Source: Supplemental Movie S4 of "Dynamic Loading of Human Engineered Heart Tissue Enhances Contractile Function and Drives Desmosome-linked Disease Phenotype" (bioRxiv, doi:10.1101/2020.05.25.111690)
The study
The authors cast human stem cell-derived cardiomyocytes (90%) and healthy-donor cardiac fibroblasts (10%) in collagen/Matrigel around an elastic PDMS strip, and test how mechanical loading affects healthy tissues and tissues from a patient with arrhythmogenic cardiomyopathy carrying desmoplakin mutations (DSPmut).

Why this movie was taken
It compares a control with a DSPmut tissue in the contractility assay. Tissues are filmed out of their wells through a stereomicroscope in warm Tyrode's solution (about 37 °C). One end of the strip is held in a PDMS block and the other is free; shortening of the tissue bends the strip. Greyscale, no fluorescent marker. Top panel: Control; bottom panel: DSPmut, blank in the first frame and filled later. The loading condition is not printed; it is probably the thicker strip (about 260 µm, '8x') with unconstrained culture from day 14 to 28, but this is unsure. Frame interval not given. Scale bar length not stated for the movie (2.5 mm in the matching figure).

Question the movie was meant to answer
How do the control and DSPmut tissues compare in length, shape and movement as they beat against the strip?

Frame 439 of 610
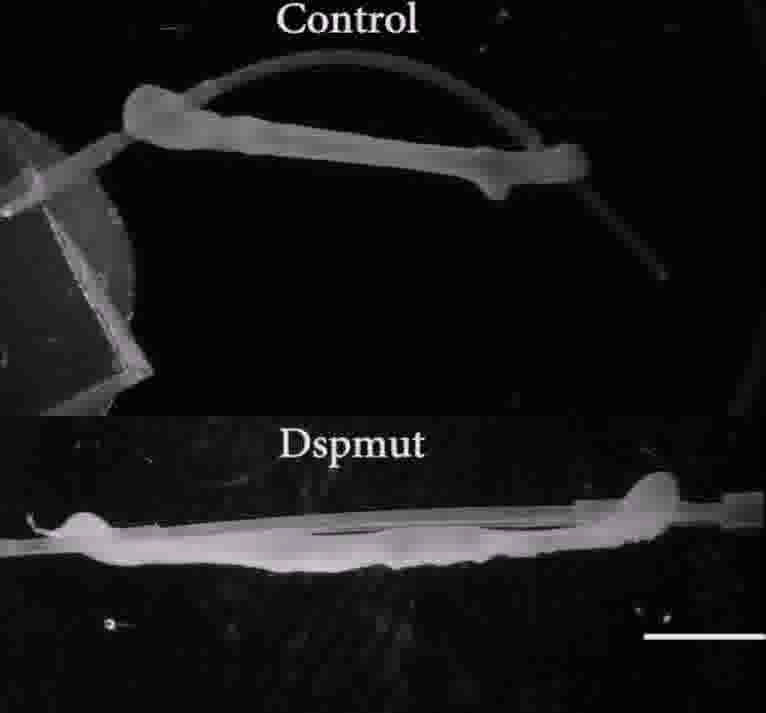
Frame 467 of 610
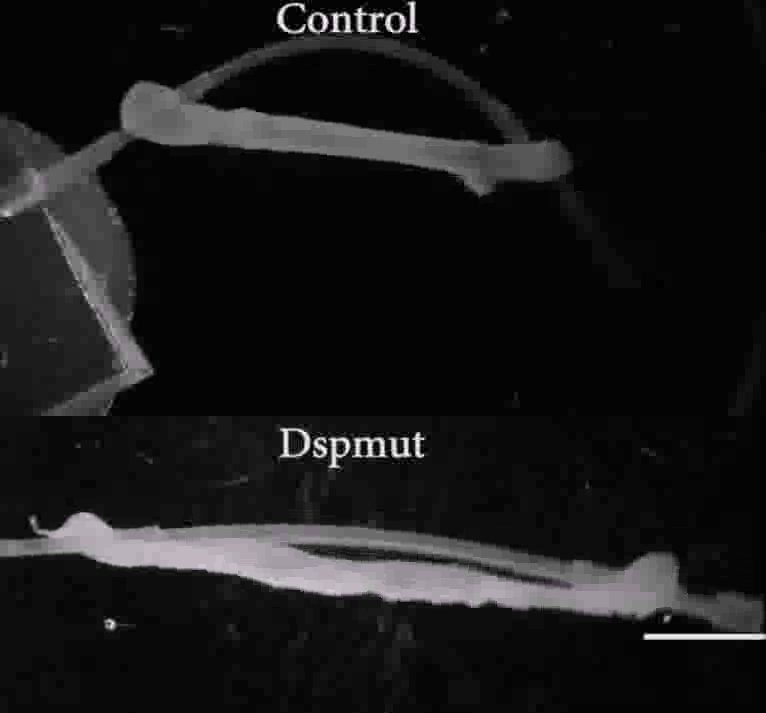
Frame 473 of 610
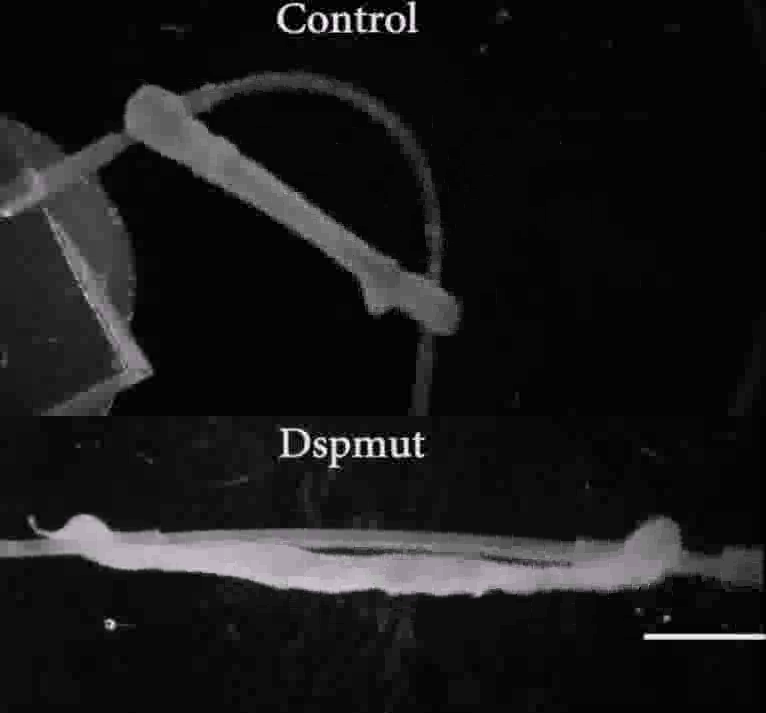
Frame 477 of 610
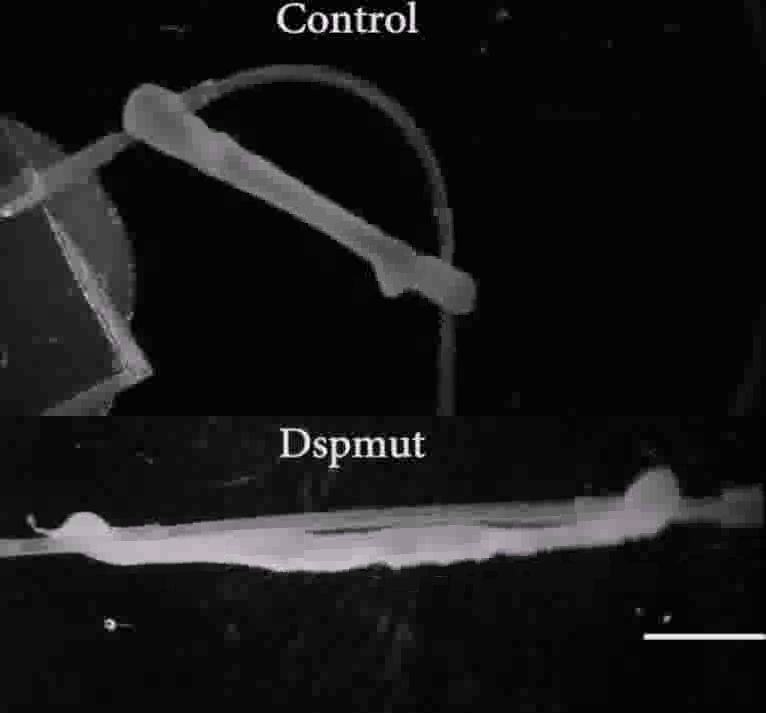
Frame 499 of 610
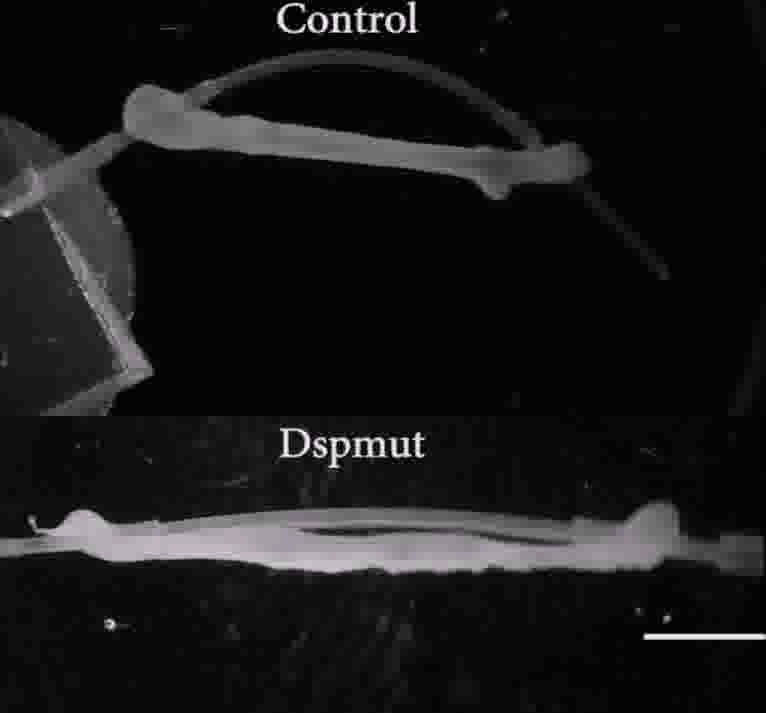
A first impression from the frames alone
The control works like a string on an already buckled bow, so its 15% shortening may be nearly isotonic. Seen: the strand is a straight chord across a bowed strip. My rough contact-sheet readings give a chord about 0.89 of the strip arc between grips at rest and about 0.75 at peak, with little change in arc length. Known: an ends-loaded elastic beam past its buckling load needs only slightly more force for a large further bend. Inference: standard elastica values for these ratios put end force only about 10% above its resting value at peak. If so, the large shortening mostly shows a soft, nearly constant afterload, and most of the force in the strip is resting tension. This qualifies the earlier note that the strip resists harder with shortening: it does, but perhaps only slightly. A healthy tissue could cross this threshold by resting tension alone.

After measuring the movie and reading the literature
Buckled strip gives heart tissue a soft load
In one healthy tissue the pull of each beat shortens the tissue by about 16-20%, while the shape of the already buckled strip implies only about a fifth to a quarter more force, if that strip is straight when unloaded, a softness the paper's own force curve already shows.

What is missing comes first. No force was measured on these tissues and the control strip is never seen unloaded, so the force ratio below is inferred from shape. The control's own shape slightly prefers a pre-curved strip, which would raise the ratio to 1.45-1.61.

In this assay a strand of heart tissue is the string of a bow. The first reader saw that the healthy strand's strip is bent at rest and proposed that a beat shortens the tissue against an almost constant force.

The shape is real in one control tissue, in 8 of 8 beats. The strip's chord is 0.91 of its arc at rest and about 0.77 at peak; tip-to-tip shortening is 16% and chord shortening about 19-20%. A straight elastic beam pulled along the strand fits to about a pixel and gives peak force 1.17-1.26 times rest across all beats, or 1.15-1.33 when the line of pull is moved. On the authors' simulated strips the same fit reads a little low (1.29 against 1.38). One other 8x dynamic tissue, in movie S3, gives 1.26-1.27 in two beats.

The reader named a pre-curved strip as a refutation. Evidence is mixed: the control fit leans to it by hundredths of a pixel, S3 leans away, and the DSPmut strip is nearly straight at rest. The latter two are different strips. I keep a 0.75 chance that the rise is below 40% in the two tissues. 'Nearly isotonic' is too strong; soft and auxotonic is fairer.

The central point is already in the paper. Figure 1E plots a near-vertical rise at full length, then a shallow slope, with force-transducer points (supplementary text). By eye it predicts 8-14% more force at peak, less than my fits. Figure 2D shows small twitches on a large resting stress. I did not find the words buckling or constant load, nor a consequence drawn from them. The supplement's pictures could not be opened.

One consequence is untested. On a soft load, length magnifies small force differences, so DSPmut lengthening and lost shortening might be partly amplified by the strip. The paper's higher DSPmut diastolic stress does not support this directly, and I measured no DSPmut force.

The nearest work opened, besides the source, describes post-held heart tissue whose load is resting tension plus twitch. Near-constant-force buckled beams are known in engineering (abstracts). The finding is right in direction, already plotted in the source, and useful mainly as a caution when reading length as contractile health.

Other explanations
1) Strip pre-curved without load, giving a steeper rise. For: control rest fit is best at 1.0e-3 per px (rms 0.540 against 0.555 for a straight strip), peak fit at 1.5e-3 (0.881 against 0.934), ratio 1.45-1.61; 2.0e-3 gives 1.86; frame-by-frame free fits also gave positive values in nearly all frames. The differences are a few hundredths of a pixel. Against: S3 prefers none or slightly opposite curvature (rest rms 0.359 straight, 0.380 at 1.0, 0.343 at -1.0), and the DSPmut strip is nearly straight at rest, 0.22-0.25e-3 per px in 4 of 4 frames although still pulled. Those are other strips, so not excluded for the control. About 0.2.
2) Eccentric pull and wrapped grips: real; shifts the ratio 1.15-1.33 and probably explains the excess over beam theory. Compatible with the main explanation.
3) Drag and inertia: matter in the fast stroke by my estimate, little at the turning point where force was compared. Not measured.
4) Tracing artefact: unlikely after the positive control, 8 of 8 beats and a second tissue. Proportions of the movie agree by eye with the still in Fig. 6A.

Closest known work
Nearest: the source preprint 10.1101/2020.05.25.111690 (opened). Same strip, force curve and large resting stress; it lacks only the beam-buckling reading and its consequence for length.
PMC3505530 (opened): heart tissue on silicone posts, load stated as resting tension (0.8 mN) plus contraction, post stiffness 0.95 N/m. Same idea of preload plus twitch; no buckling threshold.
PMC12713643 (passages opened): review citing the published version for its disease result. PMC10520681 (passages opened): magnetic cantilever setting preload.
PMC10781293, PMC12388123 (not opened; abstracts): buckled or shaped beams with near-constant force in engineering.
Ten searches of open-access titles and abstracts found no tissue paper naming the effect. Left as new: only the interpretation, and the untested consequence for length.

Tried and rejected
Frame-by-frame fits with free pre-curvature: degenerate with force (rest 1.0-3.5, peak 3.5-6.1), so profiled. First raw fits had rms up to 19 px from outliers; cleaned and repeated over all 8 beats. S2 chords by strip rows failed on tail and arrow pixels; arrow position used. Absolute mN abandoned: with a 2.5 mm bar the control arc is about 10 mm, whereas Fig. 1E reaches full length at about 12.6 mm, so either the bar or the attachment spacing differs.

